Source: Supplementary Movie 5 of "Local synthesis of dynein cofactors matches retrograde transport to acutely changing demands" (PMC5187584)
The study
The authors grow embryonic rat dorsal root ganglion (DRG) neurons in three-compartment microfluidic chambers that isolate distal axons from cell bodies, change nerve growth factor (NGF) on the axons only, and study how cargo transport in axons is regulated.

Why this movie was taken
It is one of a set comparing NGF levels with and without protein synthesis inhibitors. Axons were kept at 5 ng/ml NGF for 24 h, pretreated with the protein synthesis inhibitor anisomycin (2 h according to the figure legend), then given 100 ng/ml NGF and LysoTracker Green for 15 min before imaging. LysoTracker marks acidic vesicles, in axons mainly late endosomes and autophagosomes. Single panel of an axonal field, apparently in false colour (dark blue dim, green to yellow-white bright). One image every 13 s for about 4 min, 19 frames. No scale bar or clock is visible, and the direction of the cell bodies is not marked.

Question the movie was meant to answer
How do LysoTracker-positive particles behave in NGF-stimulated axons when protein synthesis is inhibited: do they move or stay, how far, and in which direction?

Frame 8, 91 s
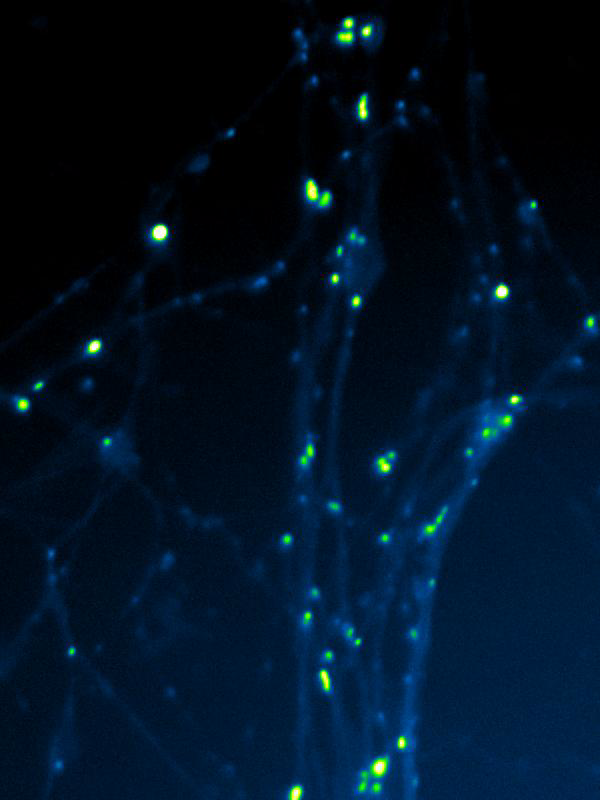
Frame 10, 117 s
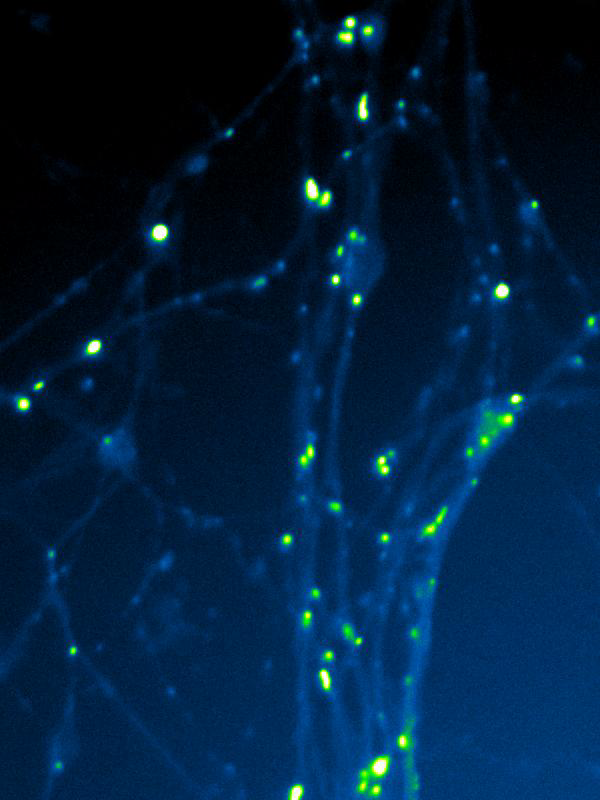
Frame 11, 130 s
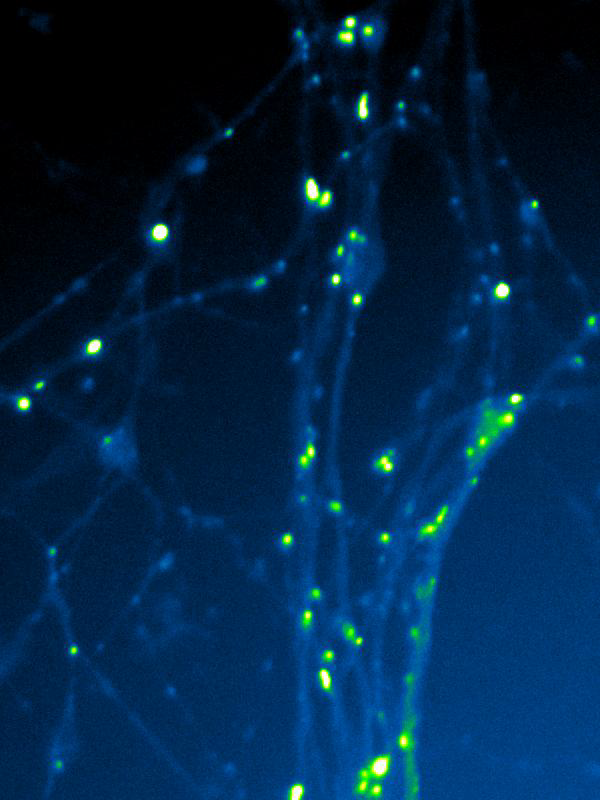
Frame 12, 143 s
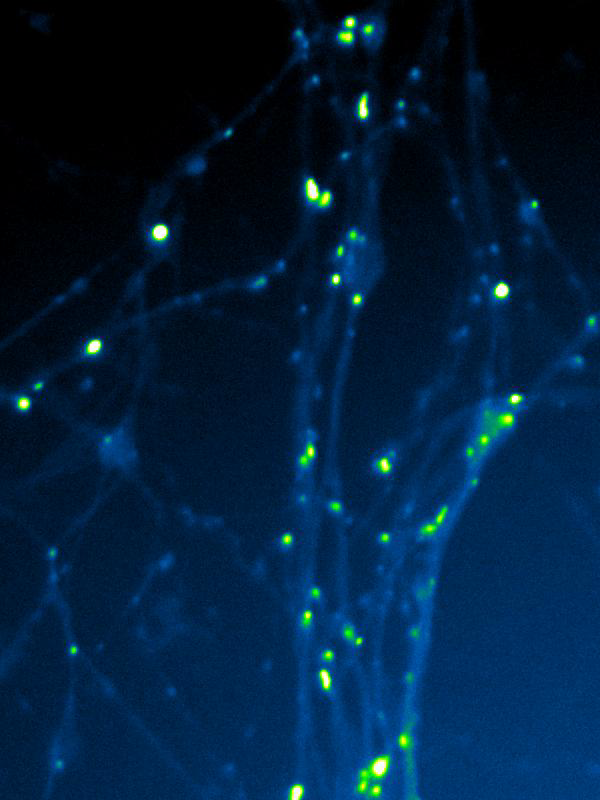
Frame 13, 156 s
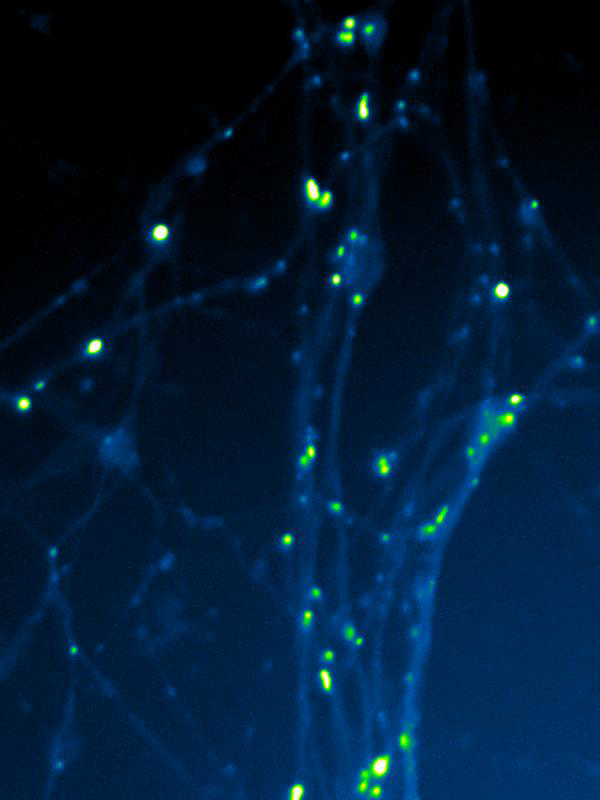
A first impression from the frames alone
Acidic organelles lose LysoTracker one at a time, abruptly and mostly for good, while close neighbours stay bright. Seen: single organelles drop sharply at different times. One of a pair in the central varicosity drops by 91 s, the punctum in the branch swelling is weak from 130 s, the parked punctum near the later traveller falls by 156 s and stays faint, and the varicosity's lower organelle drops by 182 s. Nearby organelles recover when the whole field brightens; these largely do not. Known: LysoTracker retention depends on lumenal acidity, and light can damage dye-loaded acidic organelles. Inference: an all-or-none event in each organelle, such as membrane permeabilisation or loss of proton pumping, perhaps made worse by blocked protein synthesis. An unseen departure between images or a local depth shift is also possible. If the loss is deacidification, counting vanished particles would overstate transport in this condition.

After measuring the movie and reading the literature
Acidic axon organelles fade one by one
In this movie 12 of 52 parked acid-filled organelles in axons lost more than half of their dye signal at different moments while a weak spot stayed in place, usually over tens of seconds; light damage is a likely but untested cause.

No test of cause is possible here: the movies have no pH-independent label, depth series, damage reporter or light-dose series. What can be shown is that some parked acidic organelles dim individually. The word 'abruptly' is mostly wrong.

The field flickers from frame to frame, so I converted the colours to a scalar and rescaled each frame by the contrast of puncta-free axon shafts. Fifteen of 79 early-stationary puncta ended below half their starting signal; 12 of 52 did so with a continuous track and a residual spot. All four named organelles are among the 12. Their falls start at different times, from about 65 to 130 s, and none recovers.

Neighbours are mostly independent. The nearest stationary neighbour is itself lost in only 3 of 15 cases, and end values of nearest neighbours barely correlate (0.10). In the central varicosity one organelle halves in one interval while others 12 and 25 pixels away end at 0.64 and 1.03. Neighbour ratios and unclipped flank pixels support the named falls.

Most falls take 26-104 s. The brightest puncta are clipped early, which exaggerates their plateaus, and 5 of 15 simply decay. A delayed-onset fit clearly wins in only 3 of 6 puncta. Unequal bleaching may account for part of the set.

Weak spots persist with unchanged width, which argues against departure and defocus for the named cases. I infer loss of dye retention, by deacidification or leakage, perhaps aided by light. Dye release into the cytoplasm was looked for and not found.

Blocked protein synthesis is not required. Strict losses also occur in the DMSO baseline (2/24) and Pafah1b1-siRNA stimulation (2/28) movies, and emetine gives 0/55 with one ambiguous fade. The higher strict fraction here, 12/52 against 4/118, comes from one field and shrinks to 6/79 against 6/242 under an earlier, tighter rule.

The paper scores displacement only, and I found no mention of dye loss in Fig. 1, Fig. 4, Methods or the supplement text searched. By its rules a fading parked particle is stationary or dropped, so overstated transport does not follow. The nearest opened paper, PMC7254985, already shows LysoTracker lost on neutralisation, permeabilisation and strong illumination. What is left is the staggered timing in axons: a useful imaging caution. A LAMP1 label with varied light dose would decide it.

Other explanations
1. Plain photobleaching at unequal rates plus display clipping: about 25%. For: unsaturated medians fall to 0.78 here and 0.78-0.87 in Movies 1-3; 5 of 15 losses are smooth; clipping fakes plateaus; LysoTracker Green fell to 18% after 80 s of full-power laser in PMC7254985. Against: adjacent puncta in one varicosity diverge and (240,362) halves in one 13 s interval. It probably explains some smooth faders.
2. Local depth shift: about 15%. For: single plane, slow drift of about 4 px, puncta that shift up to a few px; 3 of 15 have a nearest neighbour also lost. Against: width unchanged, no regional pattern, no return, no mirrored gainers (0/52 above 1.2).
3. Unseen departure, split or content transfer: under 10% for the four named cases, because a weak spot remains and decay mostly spans several frames. The rotating cluster (453,389) is not a clean loss; (460,184) in Movie 3 vanishes in one interval.
4. Anisomycin or blocked synthesis as a contributor: about 10%. For: highest strict fraction. Against: losses in DMSO and siRNA movies, and 0/55 strict (one ambiguous) with emetine, another synthesis inhibitor, though at a different NGF level.
5. Physiological pH change or fusion: possible, untested.

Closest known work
Nearest opened: PMC7254985 (passages). Same: LysoTracker Green/Red fade from lysosomes after chloroquine, escape after fixation-induced permeabilisation, and bleach under intense laser. Differs: HeLa, SIM, no staggered single-organelle loss in axons in the passages read. What is left as new: only the staggered, in-place, organelle-by-organelle timing in living sensory axons.
PMC12776041 (passages): axonal vesicle acidity is heterogeneous and tied to v-ATPase assembly; LysoTracker Green mainly on retrograde vesicles. Differs: no loss over time in the passages read.
PMC10459729 (abstract only): acridine orange reports lysosomal permeabilisation; different dye.
PMC4973841 (abstract only): light-activated photosensitiser disrupts endolysosomes; same mechanism class, deliberate.
Ten searches (21-23, 26-28, 34-36, 38) found no paper on staggered single-organelle LysoTracker loss in axons; titles and abstracts only, so weak evidence of absence.

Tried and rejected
Raw intensity (per-frame scaling and clipping; replaced by shaft-gain normalisation, flank pixels and neighbour ratios). Peak normalisation of the brightest puncta (rises as 1/gain because clipped). The 2 px in-place rule (missed the branch-swelling punctum; counts still reported because they weaken the enrichment). Diffuse dye release in the swelling (not seen). The grey upper-left swelling trace fell to 0.34 but was dropped because its fixed region probably no longer matched the structure (not checked). Frames 1-3 and 17-19 of the Pafah1b1 stimulation movie excluded for near-black or unstable display. Regional focus tilt (no spatial trend).

